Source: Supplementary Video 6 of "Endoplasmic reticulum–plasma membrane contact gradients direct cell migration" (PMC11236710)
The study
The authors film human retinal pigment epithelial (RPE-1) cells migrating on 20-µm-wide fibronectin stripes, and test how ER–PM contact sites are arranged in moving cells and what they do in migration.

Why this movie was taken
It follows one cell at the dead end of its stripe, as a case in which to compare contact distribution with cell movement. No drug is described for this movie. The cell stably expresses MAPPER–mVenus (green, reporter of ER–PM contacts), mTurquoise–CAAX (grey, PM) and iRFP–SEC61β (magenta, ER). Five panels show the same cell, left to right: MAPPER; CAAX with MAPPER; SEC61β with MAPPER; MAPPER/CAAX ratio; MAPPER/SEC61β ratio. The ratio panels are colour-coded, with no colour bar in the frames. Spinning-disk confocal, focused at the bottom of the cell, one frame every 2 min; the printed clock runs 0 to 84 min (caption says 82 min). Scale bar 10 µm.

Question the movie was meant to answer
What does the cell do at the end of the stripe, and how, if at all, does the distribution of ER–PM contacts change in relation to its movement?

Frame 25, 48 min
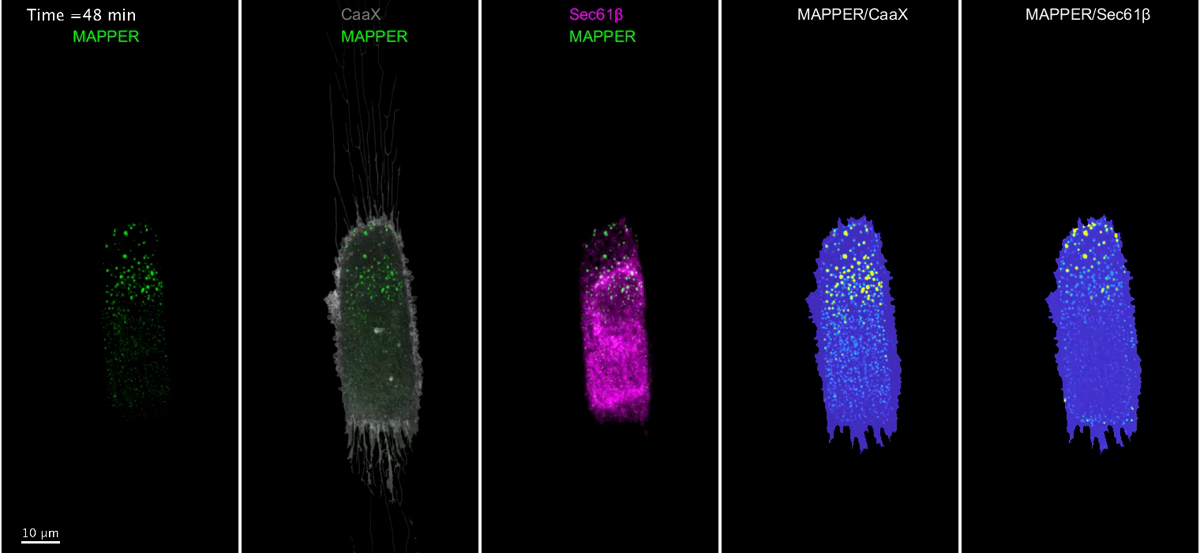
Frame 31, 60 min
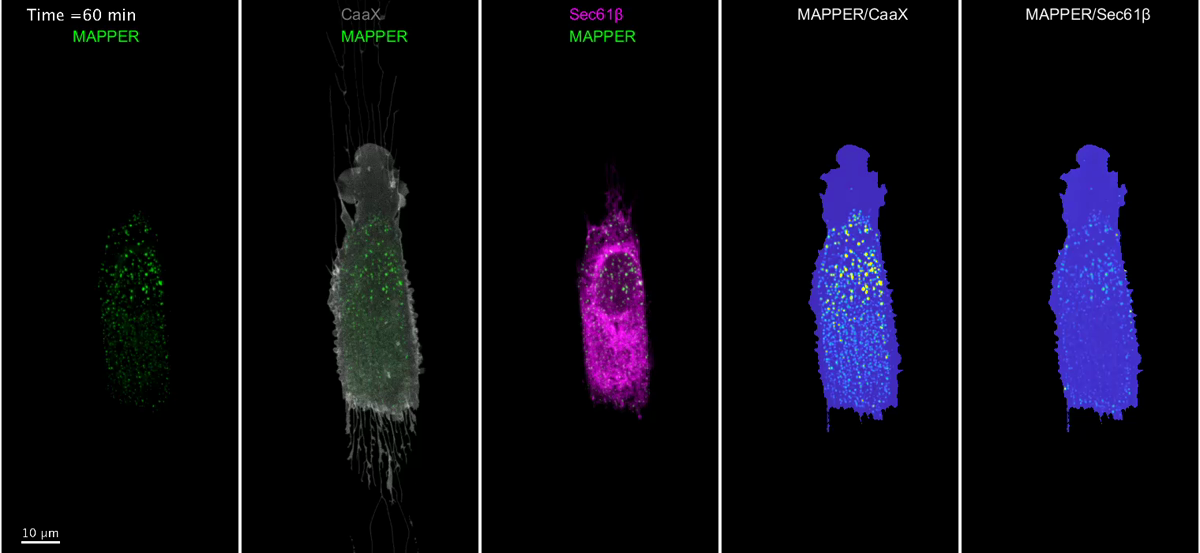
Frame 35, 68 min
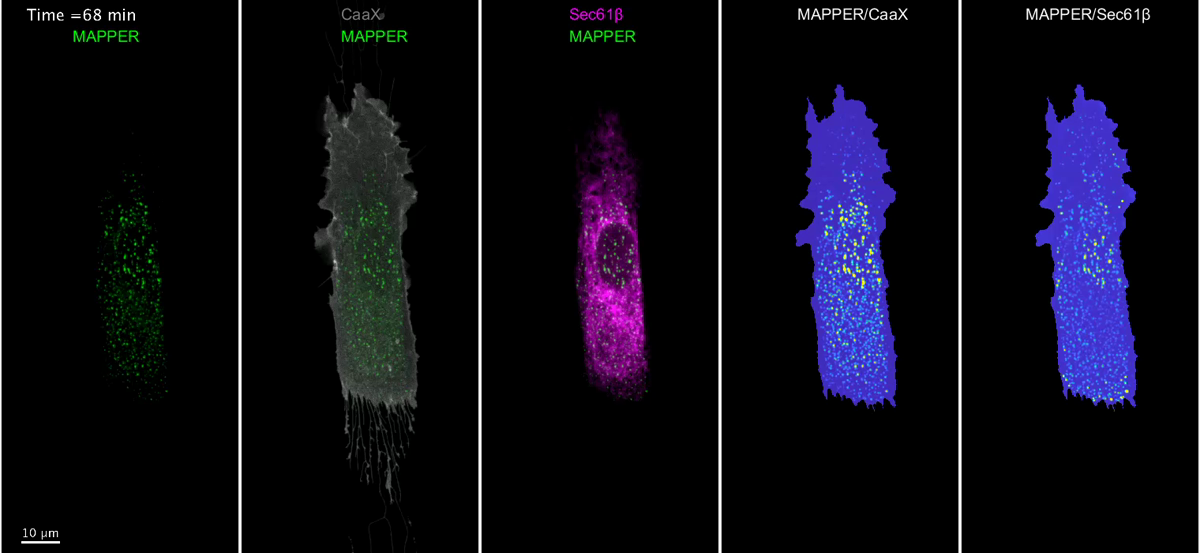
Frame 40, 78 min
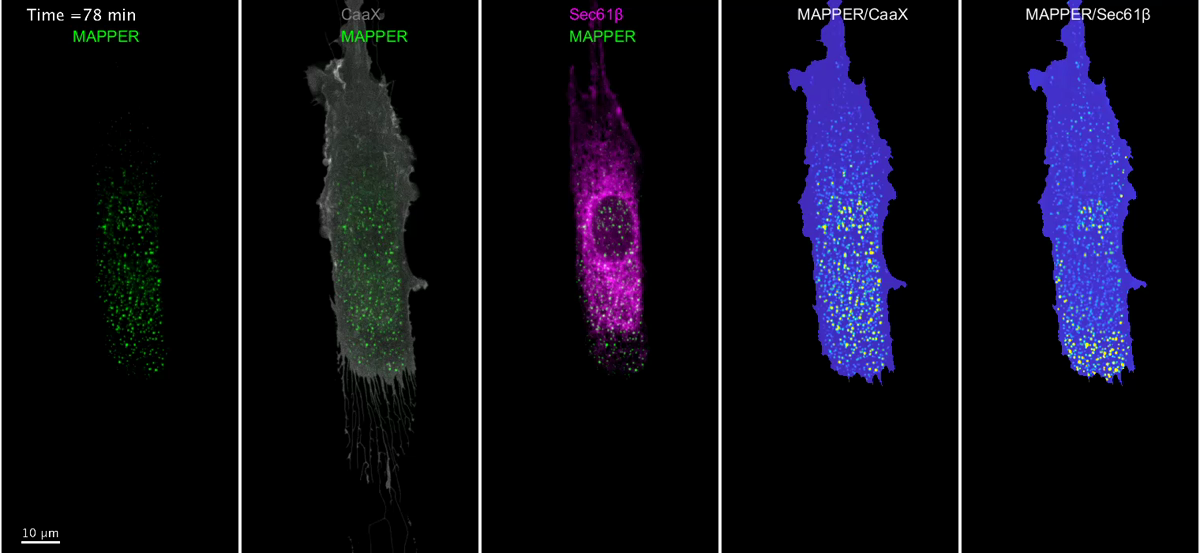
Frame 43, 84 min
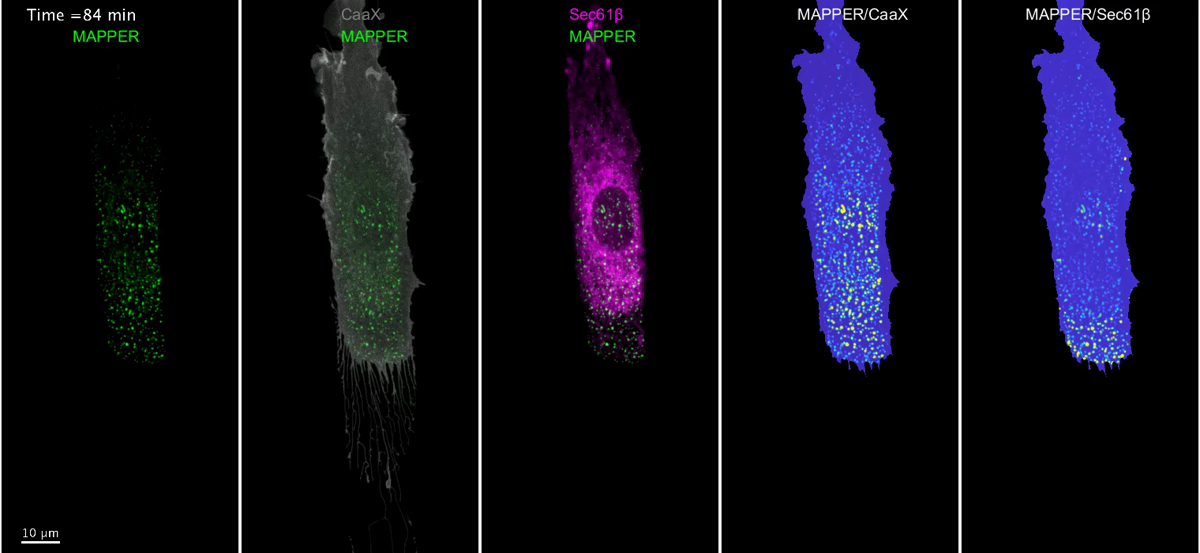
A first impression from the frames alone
Contacts at the new rear strengthen at fixed sites only after the cell is already moving the other way. Seen: from about 70 min puncta behind the nucleus brighten in raw MAPPER and MAPPER/CAAX without moving on the stripe. They form a broad rear-high plateau by 78–84 min, some 15–20 min after protrusion onset. Inference: local maturation or stabilization builds the gradient, perhaps because contacts behind the front are older and no longer disrupted by fresh protrusion or dense actin. An age gradient written by movement would explain both the polarity and the lag.

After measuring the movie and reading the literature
Contacts at new rear mostly grow after reversal
In one cell that turned round at the end of its track, contacts between its inner membrane network and its surface strengthened in place behind the nucleus, mostly 5-25 minutes after the new front pushed out; they had grown little while the cell paused, so ageing alone does not explain it.

This rests on one reversing cell, and the cause is untested. The cell reaches the dead end, pauses, and at 58-60 min pushes out a new front where its rear had been. The first reader proposed that contacts at the new rear strengthen at fixed sites only after movement, written by membrane age.

The growth is real. In a stripe-fixed patch behind the nucleus puncta amplitude is about 128 in the pause, 215 at 64 min, 413 at 72 and 609 at 84, at 4 of 4 thresholds. Puncta stay put while nucleus and ER move past. A cell-wide brightness jump occurs at 58 min, but afterwards old-rear puncta stay level while new-rear puncta triple. 'Only after' is too strong: the break could lie anywhere from 40 to 58 min, and there is no plateau by 84.

Age alone does poorly. Growth is faster after reversal than in the pause in 7 of 7 fixed patches; in the pause only 1 of 7 grows clearly, and the oldest patch fades. In favour of age, it still orders brightness across positions, so age with a movement gate survives. In one ordinary migrating cell 10 of 11 patches grow at similar or somewhat higher rates. Reversal thus seems to restart ordinary growth. Withdrawal of bulk ER is not the evident trigger: contacts rise first in 5 of 6 patches, together in 1.

Most of this is in the source paper. It reports stationary contacts, density that 'kept increasing at the former front', and faster growth in the back half; Fig. 4c-f is this cell. It favours ER curvature over age.

One point is not in the passages I read. The published sign change at 60 min is, in my measurement, largely geometric. The whole-mask gradient jumps by 0.81-1.65 log2 from 56 to 60 min in 4 of 4 measures, but within the old footprint it changes by at most 0.34 in 16 of 16 versions. Later, puncta and MAPPER/SEC61beta become new-rear-high, whereas mean MAPPER and MAPPER/CAAX stay near balance, so I do not claim that every measure of the gradient reverses locally. For this cell it qualifies the statement that cells move only after reorienting their contacts. No other opened movie shows a stripe-end reversal; the decisive test is to recompute the 53 published turns on the pre-turn footprint.

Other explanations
1. Membrane-age clock (first reader). FOR: older positions are brighter (Spearman 0.86 pause, 0.64 after; after reversal age predicts better than distance from the rear edge, 0.34). Contacts also grow with time in Video 1. AGAINST: age and position are confounded in that correlation, and absolute ages are inferred from an assumed speed. Within fixed patches 36 min of ageing gave clear growth in only 1 of 7, and the oldest patch faded (-0.033 +/- 0.007 per min). Age alone about 10%; age plus a movement gate is not excluded.
2. Focus, exposure or flattening. FOR: cell-wide jump at 58 min and flicker. AGAINST: old-rear puncta level afterwards while new-rear puncta triple. As main cause about 8%.
3. Contacts carried to the rear. AGAINST: the pattern is stationary as the nucleus moves. Under 5%.
4. Reporter released, or background lowered, as bulk ER leaves. FOR: overlapping times. AGAINST: MAPPER rises first in 5 of 6 patches. About 10% as a contributor. Falling SEC61beta does inflate MAPPER/SEC61beta.
5. Relief from fresh protrusion or dense actin. Cannot be run: no actin marker. Against it alone: this end was already retracting from about 14-20 min with little growth.

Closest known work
PMC11236710 (source; opened): nearest. Same cell, same growth at the former front, stationary contacts, position-dependent growth. It calls gradient and direction reversal concurrent. Left as new: growth nearly stops in the pause at fixed sites, and the whole-mask flip is separated from local growth, both in one cell.
PMC10917420 (VAPA, eLife 2024; opened, passages): ventral GFP-MAPPER foci in Caco-2 leader cells are immobile on the substrate and generally persist over 10 min, needing VAPA. Studied at the front; no reversal or growth gradient in the passages read.
PMC7153896 and PMC8595366 (search abstracts only, not opened): delayed repolarisation at microlane ends; refractory rear in neutrophils. No contacts in the abstracts.

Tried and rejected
Bulk-ER withdrawal as the trigger: my first draft leaned on its timing, but MAPPER rises first in 5 of 6 patches, so dropped. A general claim that the local gradient is built after protrusion: narrowed, since raw MAPPER in fixed windows goes from -0.56..+0.03 at 56 min to -0.55..+0.01 at 84. Back-tracing late bright puncta: off-puncta controls left the cell and gave invalid values, and traces overlapped until 68 min; not used. Age-bin matching: n = 2-13 late patches and an assumed 2.4 px/min front speed; weak lead only. Growth rates at 0-20 min are high (0.034-0.192), which goes against front suppression, but they rest on near-black clipped signal with changing brightness; not relied on. A single onset time could not be fixed.

